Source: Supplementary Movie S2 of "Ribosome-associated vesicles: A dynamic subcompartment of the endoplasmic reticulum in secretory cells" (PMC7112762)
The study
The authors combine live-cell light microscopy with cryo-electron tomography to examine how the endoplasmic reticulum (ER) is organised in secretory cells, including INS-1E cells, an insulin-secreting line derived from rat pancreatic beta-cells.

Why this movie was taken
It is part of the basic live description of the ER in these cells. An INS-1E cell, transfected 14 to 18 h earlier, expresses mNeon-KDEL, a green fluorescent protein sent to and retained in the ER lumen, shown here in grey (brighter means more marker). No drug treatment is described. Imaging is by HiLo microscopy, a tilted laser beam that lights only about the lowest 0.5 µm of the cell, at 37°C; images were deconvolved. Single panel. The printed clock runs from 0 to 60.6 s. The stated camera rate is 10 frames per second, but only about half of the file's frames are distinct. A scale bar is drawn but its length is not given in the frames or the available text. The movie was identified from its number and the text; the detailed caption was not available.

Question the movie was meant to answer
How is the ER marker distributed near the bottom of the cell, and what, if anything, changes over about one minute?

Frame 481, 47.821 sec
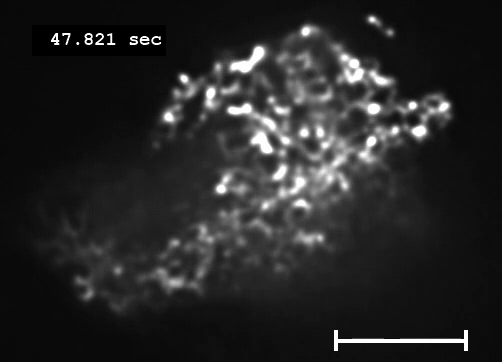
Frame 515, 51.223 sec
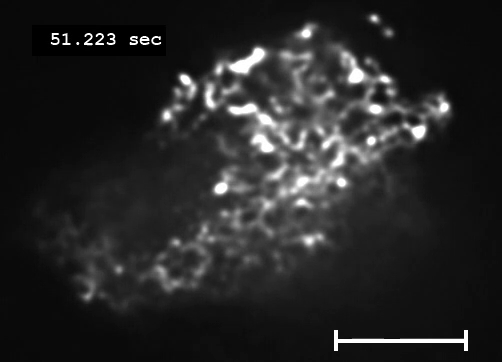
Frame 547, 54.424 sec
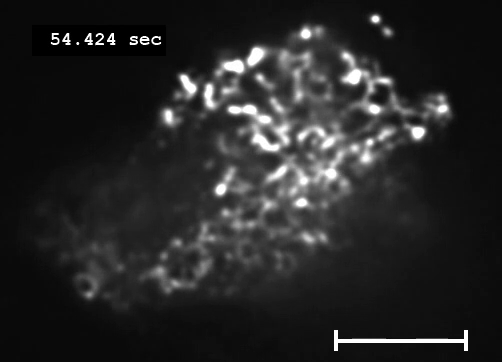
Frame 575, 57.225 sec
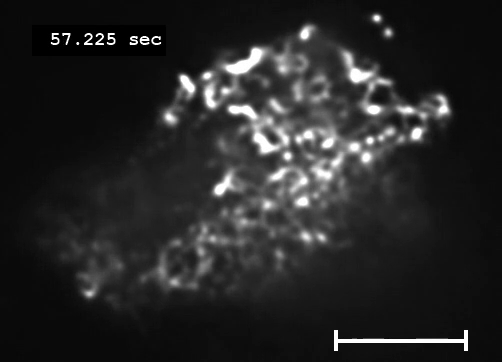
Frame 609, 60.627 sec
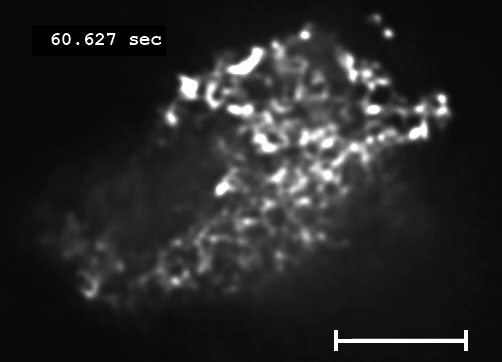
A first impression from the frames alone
A round bead of ER lumen leaves one swelling, crosses a dark gap and merges with another. Seen: a bright bead parts from the rod at about 56.4 s, stays compact with dark gaps on both sides, and joins the next swelling by 57.6-57.8 s. That swelling then becomes a thick angular body and stays so, while the donor rod keeps its shape. Known: the ER lumen is usually described as continuous, and luminal marker can form puncta along very thin tubules. Inference: this is either an ER-derived carrier, possibly a rough vesicle that exchanges with the network, or a dilation sliding along an unresolved tubule. Content that arrives as a unit and stays is the strongest sign here of discrete lumen transfer between ER elements.

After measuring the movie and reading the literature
The paper's showcase ER bead joins another swelling
In one event in one cell, a bright bead of endoplasmic reticulum content travels from one swelling to another in under two seconds, but it is the same bead the authors already show as their example of a mobile ER particle, and the movie cannot tell a free vesicle from a bulge on a thin tubule.

What cannot be decided comes first. This recording has one luminal marker, clipped intensities and no bleaching, so whether the bead is a free vesicle, whether it fuses and whether content mixes are all untested. The finding is one event in one cell, with no independent repeat in four other movies opened.

What is seen. At the upper-left edge of this INS-1E cell a compact bead of ER marker parts from a bright rod, crosses about 1.3 µm at roughly 0.7 µm/s, and joins the next swelling outward (scale). Timing and brightness are regular. The swelling's bright area steps from 137 to about 190 pixels, close to the bead's own 33-61. But that area had already more than doubled earlier and kept growing later, so the step is not proof of delivery. The first reader's description of the trip is sound.

Two details alter its meaning. First, the rod is probably not the source: a dim bead with a tail enters it about two to four seconds earlier, and the rod enlarges and then returns to size as a bead leaves. Second, the crossed gap ends brighter than before: from frame 585 it exceeds its earlier maximum in 11 of 13 frames, a change larger than in 99.7% of comparable patches, though those overlap and the patch was chosen afterwards. This could be a thin tubule behind a moving dilation. Several measurements go against that. Behind the bead the signal was at or below its own baseline at 569-573 and raised only at 577-579; a new ridge appears in only 2 of 6 columns; and the brightening builds over about 0.8 s after the bead has gone. The strand may have drifted in, or be light from the adjacent rod.

I lean to a dilation or tubule tip joined to the network (50%) over a free vesicle that fuses (35%). The authors themselves concede that light microscopy may not separate puncta from tubule components.

Is it new? No. This bead is the paper's own showcase: Fig. 1B's box encloses it, Fig. 1C-E and Movie S3 follow it, and the last panels show it joined to the swelling. The text calls such puncta 'untethered' and, in the passages read, does not mention the entry or the merger. Exchange between separate ER pieces, ER fission-fusion, and luminal puncta along continuous tubules are already published.

What is left is a modest caution: in this one example, the particle shown as untethered arrives with a tail, passes through one ER body and ends in another. Bleaching the bead in transit, with a membrane marker and unsaturated data, would decide it.

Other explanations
1. Free ER-derived vesicle (the paper's ribosome-associated vesicle) that fuses with the swelling, ~35%. For: compact, dark on both sides, no strand detected at 569-573; discrete vesicles by cryo-tomography and Sec61β on puncta in the source. Against: tail on approach; fusion not tested; authors concede light microscopy may not separate puncta from tubule components. 2. The bead stops against or over the swelling without content mixing, ~13%. For: diffraction-limited and clipped, and the swelling was changing size anyway. Against: one angular body for the remaining ~2.8 s. 3. Deconvolution, focus, drift or splice artefact, ~2%: surroundings stay in place and mean brightness is flat.

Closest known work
Nearest: PMC7112762 (opened), the same bead as the displayed example; left over as new is only the unremarked detail that it passes through one ER body and ends in another (1 event). PMC5102109 (opened, passages): separate ER inclusions exchange luminal protein by Sar1/Sec22B-dependent, atlastin-independent vesicular transport; differs by misfolded-antitrypsin cells and bulk assays, no tracked carrier. PMC2668765 (opened, passages): reversible ER fission and fusion in neurons after NMDA; slower, whole-network. PMC6876568 (opened, passages): reticulon-driven fission of single ER tubules and bright luminal puncta, balanced by atlastin fusion; overexpression. PMC6742417 (opened, passages): luminal puncta along continuous tubules by STED; supports the tubule reading. PMC11643642 (opened, passages): model of luminal flow from ER contractions; no bead merger.

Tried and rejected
Content transfer by intensity: rejected, all bodies saturate; the fall in summed bead signal from 27k to 16k while leaving the rod includes rod light. 'Donor keeps its shape' as evidence of budding: weakened, a bead had just entered it. S3 as replicate: rejected, same frames. Strand during transit: inconclusive, at or below baseline behind the bead at 569-573, raised at 577-579. Persistent strand: only 2 of 6 columns show a new ridge, and it appears gradually. Merging in dendrites: not tested. Other exchange events elsewhere in S2: not counted.

